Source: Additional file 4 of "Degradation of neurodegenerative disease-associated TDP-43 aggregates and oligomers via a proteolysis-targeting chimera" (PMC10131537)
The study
The authors make small molecules designed to bind both a C-terminal fragment of TDP-43 (C-TDP-43) and an E3 ubiquitin ligase, and test them in mouse Neuro-2a cells and in transgenic C. elegans.

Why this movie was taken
It is one of three motility-assay videos; the others show a YFP-only worm and a YFP-C-TDP-43 worm. Here the worm carries YFP fused to human C-TDP-43 (residues 219-414), expressed in all neurons (snb-1 promoter), and was treated with the compound PROTAC 2 (5 µM in the matching figure), put on the culture plates before the worms. The methods describe one-day adults in PBS, recorded for 30 s with a CCD camera on a stereomicroscope. This is a single grey transmitted-light view; YFP is not visible. A body bend is counted when the head travels across the mid-body. The printed clock runs from 00:00 to 00:30, read as minutes:seconds. Scale bar 1 mm.

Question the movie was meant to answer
How does a treated YFP-C-TDP-43 worm move in liquid, and how often does its body bend, for comparison with the other worms?

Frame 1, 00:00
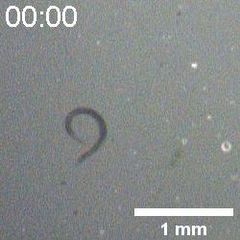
The worm swims when motor neurons drive its body-wall muscles. In *C. elegans*, cholinergic neurons contract muscle on one side while GABAergic neurons relax the opposite side. Alternation between dorsal and ventral muscle, coordinated along the body and tuned by stretch feedback, sends bends along the animal. In open liquid, healthy adults have been measured at about 1.5 full cycles per second (PMC2430527).

Here every neuron is expected to carry YFP-C-TDP-43, an aggregation-prone fragment that could impair this circuit. PROTAC 2 is meant to bring the fragment to an E3 ligase for ubiquitination and proteasomal destruction. The muscles do not express the transgene, so bending frequency is an indirect readout of neuronal function; neither the fragment nor its degradation can be seen here.

At the start, the worm is deeply bent to one side, its body curled through about 280° into an almost closed loop about 0.4 mm across. Muscle on the inner side is presumably shortened along much of the body, whose length, roughly 1.2 mm, fits a young adult. The end inside the loop is narrow and pale and the free end darker. A thin tail or a clear pharyngeal region could each look pale, so one frame does not tell head from tail. This could be the peak of a swimming stroke, a deep turn or a sustained coil from poor coordination; prompt reversal would favour a stroke or turn.

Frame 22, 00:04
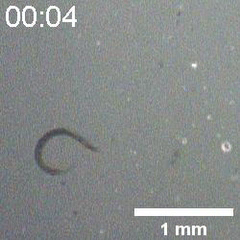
The worm's motor circuit releases the loop and swims for about three seconds before starting a second deep bend to the same side. The loop opens within the first second, starting at the tapered end that lay inside it. That end then switches sides every 0.4-0.6 s, about three cycles by 00:03, and each bend travels from it through the mid-body to the other end. That prompt, ordered alternation argues against a fixed coil or paralysis: motor neurons and muscle can still switch sides, and neighbouring regions bend one after another.

The body moves about 0.3 mm toward the tapered end, opposite to the wave. This is what forward swimming led by the head would look like, although a reversal led by the tail is not yet excluded.

From about 00:03.5 the leading end stops alternating and keeps curling toward the side of the first loop, so by 00:04 the body is again in a deep C. The opposite-side bends in between are clearly shallower than either loop, which suggests a dorsal-ventral bias in the deepest bends. Whether PROTAC 2 preserved this rhythm needs the untreated worm and a full bend count.

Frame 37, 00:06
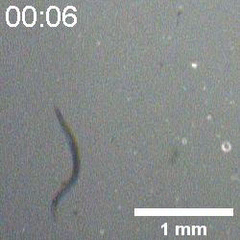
The motor circuit switches from a sustained one-sided bend to rhythmic alternation. Just after 00:04 the deep C tightens instead of reversing, and the tapered end curls inward until the worm forms an almost closed coil of about 300°, held with little movement for roughly a second. Muscle on the inner side probably stays active while the opposing side stays relaxed. By 00:05 the tapered end has straightened while the other half is still hooked, and the old bend runs off toward that end. The mid-body then bows to the opposite side, back, and opposite again by 00:06, three reversals in about a second.

The worm leaves the coil with its body axis turned about 75° toward the coil's inner side, compared with its heading at 00:03. That favours an omega-like reorienting turn, which other *C. elegans* make with a deep, usually ventral bend (PMC5030097). A lapse in side switching from residual C-TDP-43 toxicity could also produce it; recovery shows the circuit was not locked.

The bends after the coil are comparably shallow on both sides, so the dorsal-ventral bias appears only in the coiling bout. Relaxation again begins at the tapered end, the end that led the worm before the coil.

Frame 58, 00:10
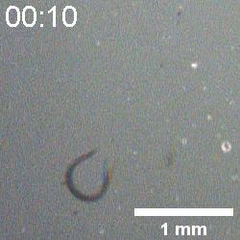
The motor circuit swims through about two cycles, then again drives a deep one-sided coil. From 00:06 to 00:08 the leading, tapered end keeps switching sides every 0.4-0.6 s and the mid-body bows both ways within clock second 00:08, so alternating excitation and inhibition still works. Just after 00:09 the tapered end hooks back toward the side of the earlier coils and does not reverse. Within about half a second that curvature occupies most of the body in a near-closed loop of about 270°, probably with extensive muscle shortening on its inner side.

The worm then holds this loop almost motionless for about a second, so the rhythm pauses rather than just reaching a deeper stroke. Late in clock second 00:10 the tapered end is already uncurling while the mid-body stays bent, so the neighbouring segments are out of phase, not locked. Bending and release both reach this end first.

All three deep loops have fallen on one side. In other *C. elegans* deep turning bends are usually ventral (PMC5030097), so a normal turning bout could explain the bias; uneven motor output from residual C-TDP-43 is also possible, and the other worms are needed to judge.

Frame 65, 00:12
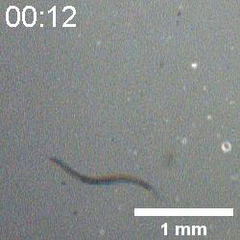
The worm's motor circuit releases the coil and returns to travelling dorsal-ventral waves. The tapered end swings to the opposite side first, while the old bend moves along the body and, by about 00:11, remains only as a hook at the far end. A new bend on the coil's side then starts at the tapered end and moves the same way, followed by another opposite bend at 00:12. This repeat comes after just under a second, or about one cycle per second, though one cycle cannot give the 30-second count.

The coil again leaves the worm facing a new way: its body axis is now about 50-60° further round toward the coil's inner side than just before the coil. Two coils followed by same-direction turns make a reorienting manoeuvre more likely than a simple stall.

Ordered propagation suggests that neighbouring motor neurons and muscles remain coupled, probably through stretch feedback. The body also moves about 0.15 mm toward its tapered end, as expected from waves running away from it, so that end is more likely the head, although a reversal would look similar.

Outside the coil, bends on both sides are similarly moderate, so any side bias may be limited to coiling bouts. The S-shapes carry two opposite bends at once, a somewhat shorter wave than the broad C often drawn for thrashing.

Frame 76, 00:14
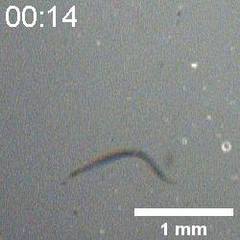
The motor circuit holds a steady swimming rhythm, with no coil or pause in this interval. Each bend starts at the tapered end, passes through the mid-body and fades at the other end as the opposite bend follows. A similar posture recurs about every 0.9 s over roughly two cycles, so the single-cycle estimate of about one per second holds. The 30-second count will still be lower if coils interrupt the rhythm.

The body advances about 0.2 mm toward the tapered end, opposite to the wave, so the bends are producing thrust. This supports that end being the head in forward swimming, though sustained reversal remains possible.

The bends are uneven: the mid-body makes a broad arch on one side, seen again at 00:14, and a shallower one on the other. The deeper mid-body bend is now on the flank opposite the coils, so the coils do not reflect a fixed dorsal-ventral bias in all bending. Motor output is well coordinated here, but how much PROTAC 2 contributes is unknown.

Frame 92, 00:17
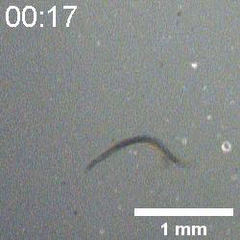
The motor circuit keeps a regular forward-type rhythm, again with no coil or pause. The mid-body arches one way, bows the opposite way and arches again three times in just under 3 s. That fits the earlier period of about 0.9-1.0 s and means six side switches. Such repeatability suggests that motor excitation, cross-inhibition and stretch feedback are holding a stable rhythm, so the earlier coils look like episodes rather than the default pattern.

The worm advances about 0.2 mm toward its tapered end, which also swings more widely than the trailing end. Several seconds of steady progress this way make a long reversal less likely and the tapered end more probably the head; motion blur may exaggerate its taper.

The unevenness between sides depends on where along the body one looks. The leading quarter bends almost equally both ways, whereas the mid-body and trailing half bend more strongly into the arch. Muscle on that flank may be driven harder behind the head, or the opposite bend may fade faster as it travels. Whether PROTAC 2 sustains this rhythm still depends on the untreated worm.

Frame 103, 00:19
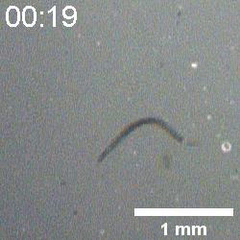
The motor circuit sustains its alternating rhythm, and the worm completes about two more cycles without coiling. The leading, tapered end swings across the body axis four times. Each new bend appears there, travels back through the mid-body and fades toward the other end, so similar postures return every 0.9-1.1 s. The steady order suggests that a rhythm from the front half is relayed backward, probably by stretch-sensitive excitatory motor neurons. In other studies of *C. elegans*, B-type motor neurons drive forward movement and are activated by body stretch (PMC5780044).

Bending weakens along the body: the trailing quarter swings through only about a third of the curvature range of the leading quarter. It still curves visibly when the arch reaches it, but the opposite bend has almost died out by then. Lower muscle drive there is one explanation, and passive following is another.

By 00:19 the mid-body arch is deeper than at 00:17, and the body has moved about 0.2 mm, partly forward and partly sideways. Seven seconds without coiling shows durable coordination, but not by itself a PROTAC 2 effect.

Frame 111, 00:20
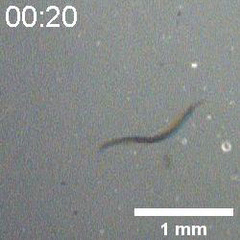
The motor circuit completes about one and a half more cycles without coiling, and the worm may be starting to steer. The mid-body arch present at 00:19 travels toward the trailing end as the leading end bends the opposite way. A new arch then forms behind the tapered tip and moves back in turn. A similar S-posture returns after roughly a second, so the rhythm has neither slowed nor sped up.

The body often holds two opposite bends at once, so one wave spans roughly a body length. Swimming worms in thin liquid usually show a wave longer than the body and crawling worms a shorter one (PMC4277086); this worm lies near the boundary, while its rate is about twice the 0.5 cycles per second of crawling (PMC2430527). Surface contact or altered neuronal timing could shorten the wave.

The latest leading-end swing is larger than the previous one to that side, and the body axis turns about 10° the same way while the worm advances about 0.1 mm, its usual pace. Uneven head-muscle drive could produce such steering, but one cycle cannot separate it from ordinary variation.

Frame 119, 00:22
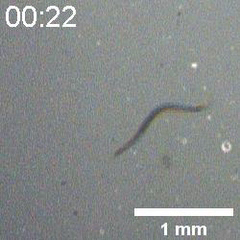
The motor circuit completes roughly another one and a half cycles without coiling, and still relays each bend backward. The leading end bends across and forms an arch behind itself. While the mid-body is still arched, that tip hooks sharply to the opposite side in about 0.2 s. The hook then broadens into the next bend as the old arch fades toward the trailing end. Muscles near the tip thus switch sides before those behind them, as expected if the anterior circuit leads. Matching postures recur after about 0.9 s, so the rhythm is unchanged.

At 00:22 the arch is deeper than one cycle earlier, probably from stronger muscle shortening on its inner side. Between matching phases the axis turns about 7° toward the side the leading end pointed at 00:20, giving modest support to steering. The deeper arch curves the other way, so it does not simply explain the turn; asymmetric head swings might. Fluid drift is a weak alternative, because debris around the worm stays in place.

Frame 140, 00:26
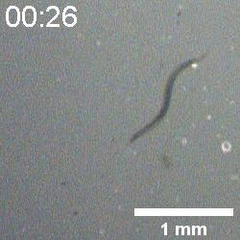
The motor circuit keeps relaying alternating bends backward, with no coil seen, while the worm swims forward and steers. The leading end switches sides seven times in just under 4 s, so a full cycle takes about 1.1 s, close to the earlier rhythm and no more than slightly slower. Each bend again starts near the tip and moves back. By 00:26 the bend on the inner side of the turn has reached the mid-body while the tip has crossed over.

The worm advances about 0.25 mm, and its axis turns about 24°, roughly 6-7° per cycle, continuing the earlier turn. Bends toward the inside of that turn are now at least as deep as those toward the outside, whereas earlier the mid-body bent more to the outside. Stronger muscle shortening on the inner flank may therefore contribute. Drift is unlikely to be the main cause, since nearby debris hardly moves. About fifteen seconds without a coil show that the circuit can sustain coordinated output, although whether this reflects C-TDP-43 removal by PROTAC 2 needs the untreated worm.

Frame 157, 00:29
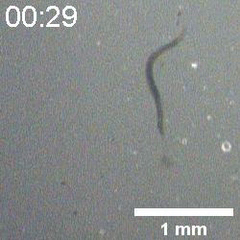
The motor circuit keeps its regular alternation, with no coil seen, and steers the worm more strongly. The leading end switches sides about seven times in 3 s, with matching postures every 0.9-1.1 s. The rhythm is therefore essentially unchanged late in the recording, with no sign of fatigue.

Just after 00:27 almost the whole body behind the tip briefly curves to one side in a broad C instead of the usual S, so muscle along one flank is probably active together. The trailing end keeps that curve for about a second while S-shapes return in front of it. This worm can thus also make a thrash-like stroke.

The body axis turns about 10° per cycle, nearly 30° in all, while the worm advances roughly 0.2 mm. The C and the lasting trailing bend lie on the inside of the turn, on the same flank that shortened in the three early coils. The sharp bend at 00:29 lies on the outside, so uneven muscle drive explains the turn only partly. Nearby debris barely moves, which makes drift a poor explanation for the rest.

About 18 s without a coil shows that function is sustained, but rescue by PROTAC 2 can only be judged against the untreated worm.

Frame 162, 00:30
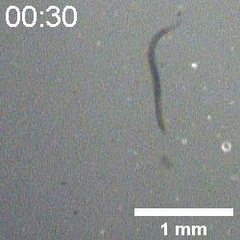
The motor circuit finishes the recording with one more complete cycle, with no coil, ending close to the posture it had at 00:29 after about 0.9 s. The leading end crosses to the opposite side and back, while the deep bend behind it travels toward the trailing end. It covers roughly 0.5 mm in about 0.7 s, shrinking as it goes. A steady backward wave is what local stretch-coupled relay between motor neurons would produce, though a centrally timed rhythm could look similar.

The worm advances only about 0.05 mm, and its axis shifts just a few degrees, so the steering seen just before has eased.

Counting the loop already present at the start, the worm made three coils, all to the same flank and all within the first 11 s. Across the recording its leading end switched sides about 53 times, or about 26 full cycles. Outside the coils the rhythm is about one cycle per second, below the 1.5 reported for healthy worms in bulk liquid (PMC2430527). The circuit is functional but not fast; whether PROTAC 2 made it so by removing C-TDP-43 needs the untreated and YFP-only worms, and more animals.

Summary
Motor neurons swim the worm by exciting muscle on one side and, through GABAergic neurons, relaxing the other. Stretch feedback probably helps relay each bend along the body. YFP-C-TDP-43 is expected in every neuron, so movement reports circuit function indirectly. From the first second, bends begin at the leading, tapered end and travel backward, and the worm always progresses toward that end, probably the head. Early output was episodic: three deep coils, already formed at 00:00, from 00:03.5 to 00:05 and from 00:09 to 00:10, were separated by two to three swimming cycles. All three bent to the same flank, the last two were held for about a second, and these left the body axis turned by about 75° and 50-60°. From 00:11 the rhythm ran without a coil, a cycle taking about 1.0 s. Most postures were S-shaped, with one broad C just after 00:27. Between 00:10 and 00:30 the body moved roughly 1.3 mm, about one body length, and from 00:17 its axis turned about 80° toward the coil side. The rhythm showed no obvious slowing, so neurons and muscles sustained coordinated work.

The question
This treated worm swims actively. Its leading end crosses the body axis about 53 times in 30 s (26-27 full cycles), at about one cycle per second outside the coils. In the companion movies, the untreated YFP-C-TDP-43 worm makes about 40 crossings in 30 s (about 0.75 cycles per second) with one coil of about two seconds near 00:21-00:23. The YFP-only worm cycles at about 1.6 per second over its first 16 s, close to the 1.5 reported for healthy worms in liquid (PMC2430527). The treated worm is therefore intermediate, as partial rescue would predict. With one worm per group, and worms of clearly different length (about 1.25 mm treated, 1.0 mm untreated, 0.9 mm YFP-only), these movies alone cannot show that PROTAC 2 improved movement, and none of them shows C-TDP-43 being removed.

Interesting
1. The coils appear only in the first 11 s, all to one flank, and the two seen from start to finish turn the worm, which favours omega-like reorientation (usually ventral in other worms, PMC5030097) over simple failure of side switching. The untreated worm also coils and the YFP-only worm briefly closes into a ring near 00:18, so coiling is not specific to C-TDP-43. Longer blinded recordings of all groups, with calcium imaging of cholinergic and GABAergic motor neurons, could test whether its frequency or duration differs.

2. From 00:17 the worm turns steadily by about 80° toward the flank that shortened in the coils. Debris around it hardly moves, so fluid drift is an unlikely cause; uneven dorsal and ventral drive is more likely but not shown. Before the turn strengthened, the mid-body bent more to the opposite side, so bend depth alone does not explain it. Curvature tracking in many worms would help.

3. The leading end looks narrow and pale even while the coils are held still, so its taper is not only motion blur. A clear pharyngeal region at the head could look like this; a reversal lasting the whole recording is less likely but not excluded. Its wave spans about one body length, shorter than usual for thin liquid (PMC4277086). Sharper imaging of the pharynx would settle direction; deeper liquid would test surface contact.

